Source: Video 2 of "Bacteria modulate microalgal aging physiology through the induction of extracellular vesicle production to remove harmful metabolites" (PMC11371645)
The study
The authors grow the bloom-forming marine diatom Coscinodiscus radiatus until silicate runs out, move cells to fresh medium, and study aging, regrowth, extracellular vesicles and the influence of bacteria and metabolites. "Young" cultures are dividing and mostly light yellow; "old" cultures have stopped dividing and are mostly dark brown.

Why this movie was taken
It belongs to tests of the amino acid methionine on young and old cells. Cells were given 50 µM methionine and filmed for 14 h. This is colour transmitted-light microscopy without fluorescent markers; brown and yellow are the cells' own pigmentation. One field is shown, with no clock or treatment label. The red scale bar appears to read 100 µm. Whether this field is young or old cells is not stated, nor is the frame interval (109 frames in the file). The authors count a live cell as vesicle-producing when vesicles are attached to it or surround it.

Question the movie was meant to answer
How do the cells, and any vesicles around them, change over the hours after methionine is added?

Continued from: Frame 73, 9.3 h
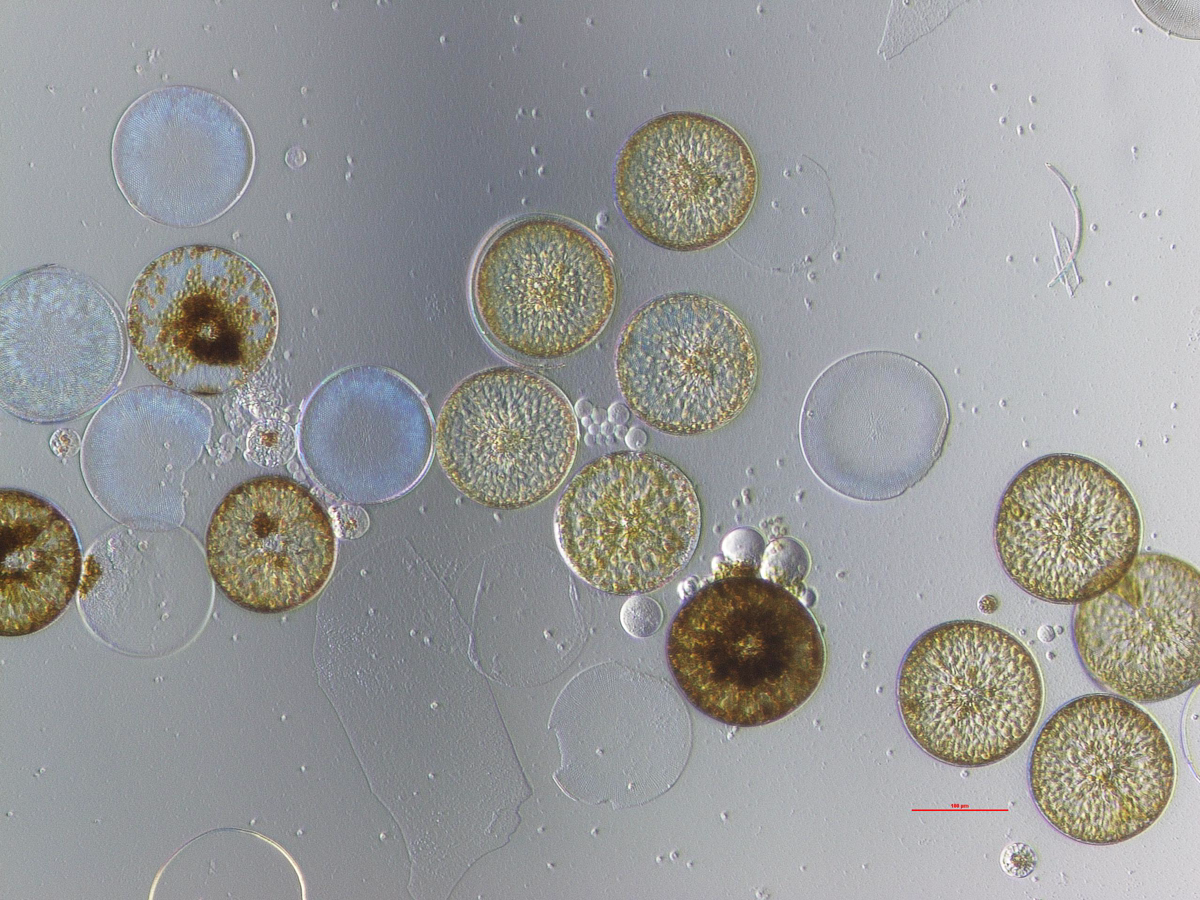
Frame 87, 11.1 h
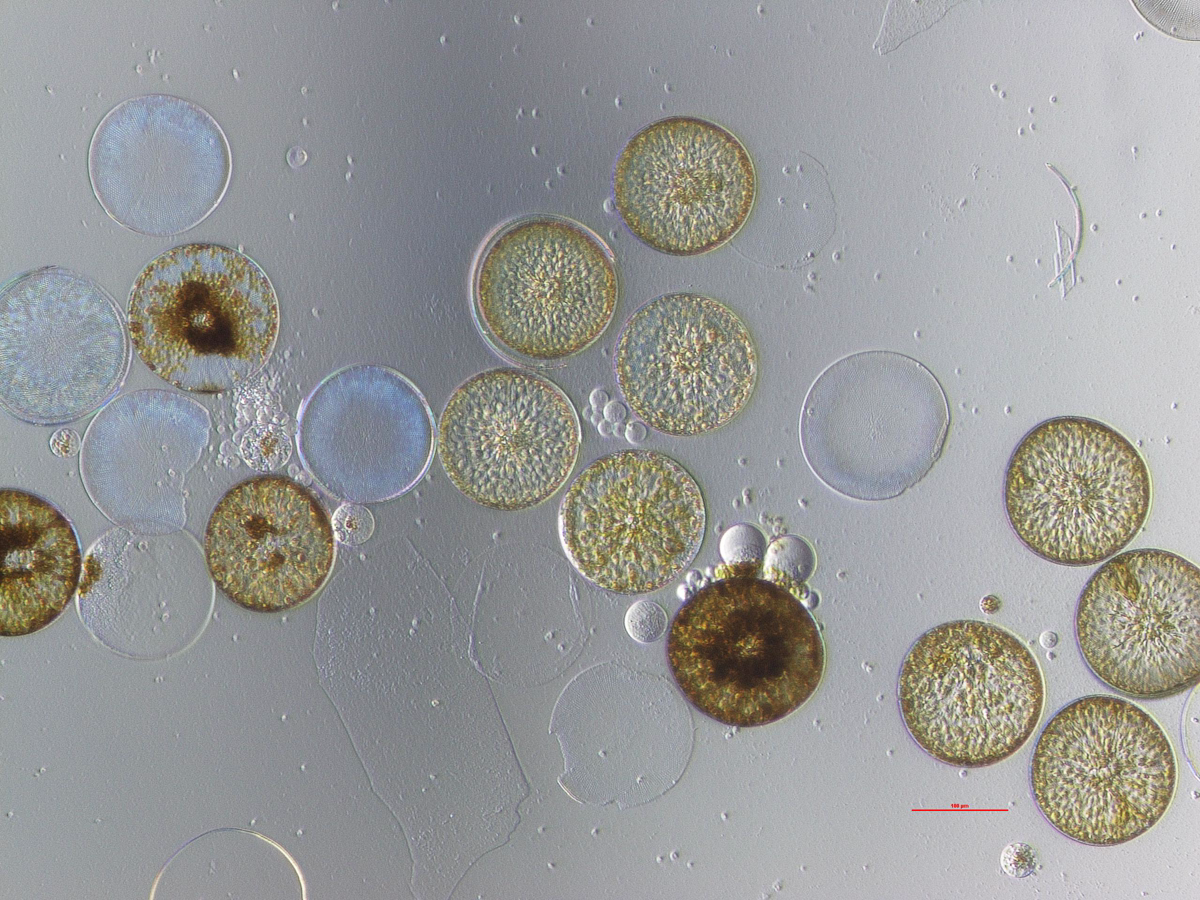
The fourth *Coscinodiscus* pair completes its release. The sisters barely move until 10.4 h, then by 10.5 h the upper one jumps about 40 µm away and the overlap vanishes. The lower sister sharpens as the two settle side by side, so the last contact probably let go suddenly. The uppermost empty valve also drifts about 25 µm near 10.9 h, showing that passive movement occurs here.

The cell left of this pair, one of the sisters released in the second separation, quickly rearranges its interior: its radial pattern is centred at 10.5 h, but by 11.1 h plastids crowd one side. This probably reflects cytoskeletal transport; nuclear migration before division, known in some centric diatoms, or stress could cause it. Its own sister keeps a centred radial pattern. The upper left cell keeps its dark plastid mass and bare patches.

The left-hand vesicles persist, with round, crisp clear bodies between the upper left cell and the brown-holding vesicle. The central cluster falls from about ten vesicles to six, by fusion, bursting or concealment. The very dark cell's blebs add only a few micrometres.

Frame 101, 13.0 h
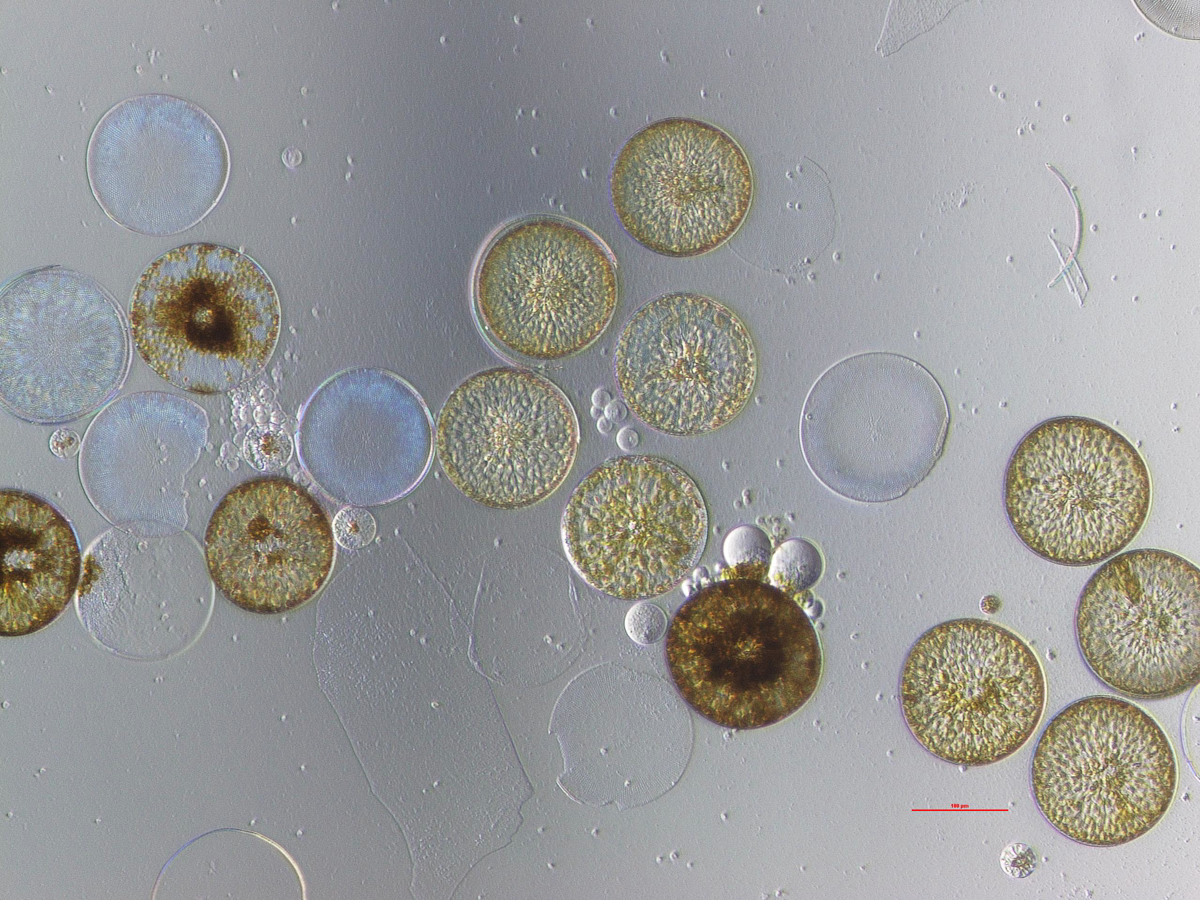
The *Coscinodiscus* cell left of the fourth pair takes its interior apart and rebuilds it within about two hours, showing that its cytoplasmic transport still works. Its plastids crowd one side at 11.1 h, then lose the radial pattern and spread around a dense rim by 11.4–11.5 h. By 11.8 h they gather into patches near the centre, by 12.1 h they mass in the half opposite the earlier crowding, and from 12.3 to 13.0 h they return to rays around a near-central focus. In other centric diatoms the nucleus migrates to the girdle for mitosis and daughter nuclei then recentre, so this may be a division seen end-on, about ten hours after this cell parted from its sister. Afterwards it absorbs roughly a tenth more blue light than before while the sister is unchanged, which plastids spreading over more of the cell could explain. No nuclei, cleavage plane or new valve can be seen, so a transient disturbance remains possible. The rapid recovery weakens the stress explanation for this cell.

Between 11.3 and 11.4 h, a clear vesicle about 18 µm wide beside this cell collapses into faint fragments. Bursting is therefore one way vesicles are lost here.

In contrast, the upper left cell keeps its dark mass and bare patches. The very dark cell's blebs and the left-hand vesicles persist almost unchanged, and no new release or sister separation appears.

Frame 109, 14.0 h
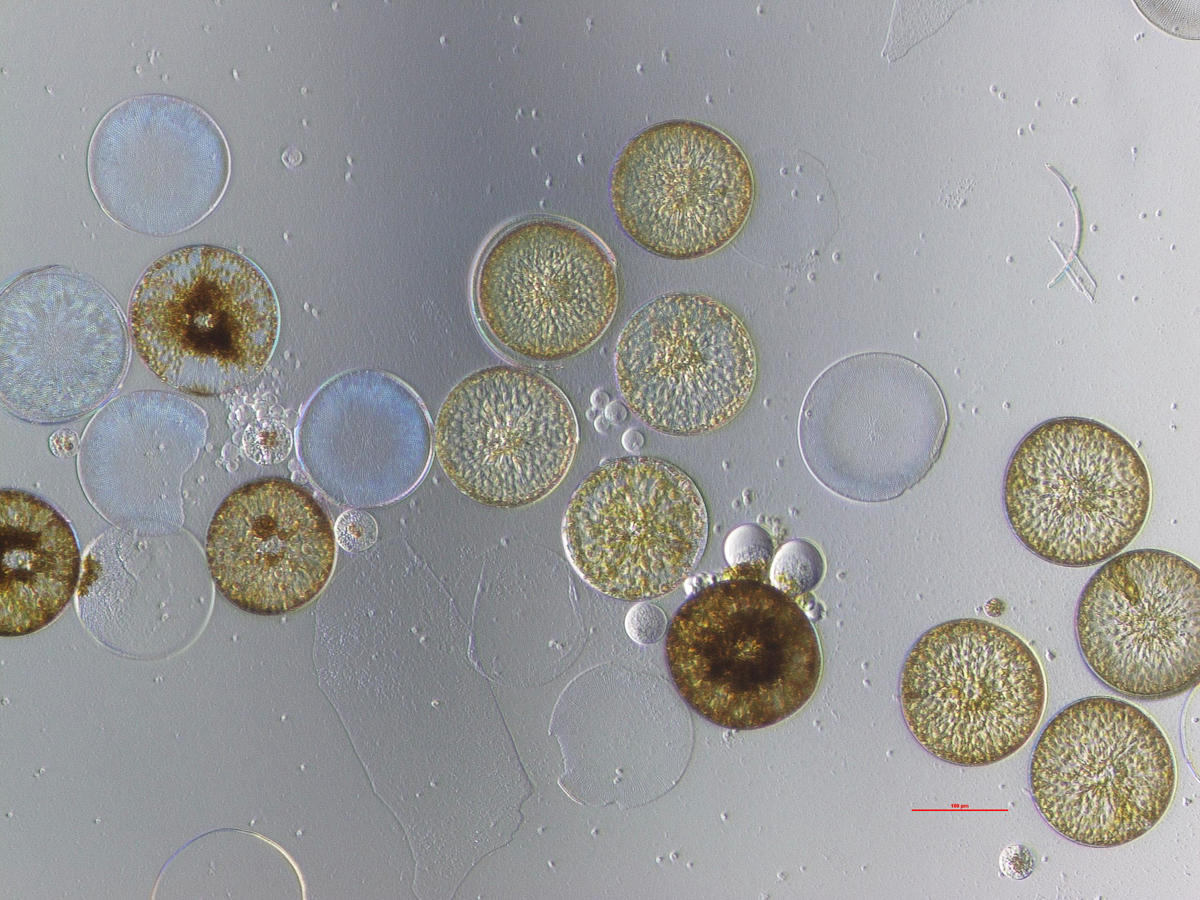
The *Coscinodiscus* population ends the recording in a quiet phase, with no new vesicle burst or sister release. The clearest changes are inside cells. In the upper left cell the dark plastid mass becomes more angular and slightly smaller, while scattered plastids partly refill some bare patches, which fall from about 42% to 37% of the disc. Cytoplasmic transport therefore probably continues, so the gathering may be partly reversible rather than a one-way decline. The cell left of the fourth pair keeps its restored radial pattern, supporting recovery from its rearrangement without proving division.

The very dark cell stays full. Its two main blebs keep their size, but fine granules stand out more at their bases, perhaps settling or degrading contents, although focus could contribute. The left-hand vesicles also persist, with some of the clear bodies now larger, probably by fusion.

Over 14 h, four pairs separated, one cell released a sudden burst and the upper left cell probably shed vesicles gradually, while many vesicles were present from the start. Without an untreated control, none of this can be assigned to methionine.

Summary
*Coscinodiscus* cells build new valves inside the parental girdle, and the sisters part when it releases them. Four pairs separate: two by 1.6 h, one by 2.5 h, and one that first slips at 5.4 h and clears at about 10.5 h. Nine visible discs become thirteen, with no cell obviously emptying. Colour fades as stacked plastid layers part, so a paler disc need not mean lost pigment. Division probably began before filming.

Vesicles lie among cells and empty valves from the start. The upper left cell probably sheds many small ones gradually from about 1.9 to 3.8 h, and the very dark cell releases material in a burst between 3.6 and 3.8 h. The burst's two main blebs swell fastest until about 7.5 h, then slow and level off near 50–55 µm, while the cell stays full. Brown-holding vesicles fuse from three to one by 4.0 h, and one clear vesicle bursts at 11.4 h; others rearrange or are covered.

Plastids also move within cells. The upper left cell gathers them from the start into a lasting dark mass that levels off after about 8.4 h, whereas the cell left of the fourth pair rearranges and rebuilds its radial pattern from 11.1 to 13.0 h.

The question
The movie answers partly: it shows what changed, but not whether methionine caused it. Most cells stay intact with spread plastids, and four sister pairs separate (compare 0.0, 4.9, 5.7 and 11.1 h). Vesicles precede the recording; one cell probably sheds more (compare 1.6 and 3.1 h), another adds a clear burst (3.6–3.8 h), and both deposits persist to 14.0 h. There is no field-wide wave of release. Vesicle contact alone is a weak sign of origin here, because moving cells cover and displace vesicles. The separations do not settle the culture's age: sister pairs also part, and vesicles also appear, in the authors' movie of old cells. That movie is not a matched untreated control; such a control and replicate fields are needed.

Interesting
Sister release is stepwise. The first, third and fourth pairs each jump, pause or creep, and jump again, with pauses from about a quarter of an hour to nearly five hours. Successive girdle contacts may fail (moderately sure). Faster imaging with silica dye and tracer beads could separate girdle failure from water movement.

Two cells release material in different ways. The upper left cell sheds small clear bodies over about two hours while its plastids draw inward, whereas the very dark cell bursts within eight minutes and its blebs then enlarge for hours, with brown material at their bases. The blebs may still be connected and filling, or swelling osmotically (unsure). Membrane and viability dyes, photobleaching and osmotic shifts would help.

Plastid arrangement differs between cells. The upper left and left-edge cells develop dark central masses and release no sister, while separated sisters stay mostly evenly spread. The masses could mark stress, aging, a response to prolonged light or preparation for division (unsure). The other cell's rebuilding from 11.1 to 13.0 h could be division seen end-on. Nuclear and silica dyes, chlorophyll fluorescence and longer lineage tracking would test this.

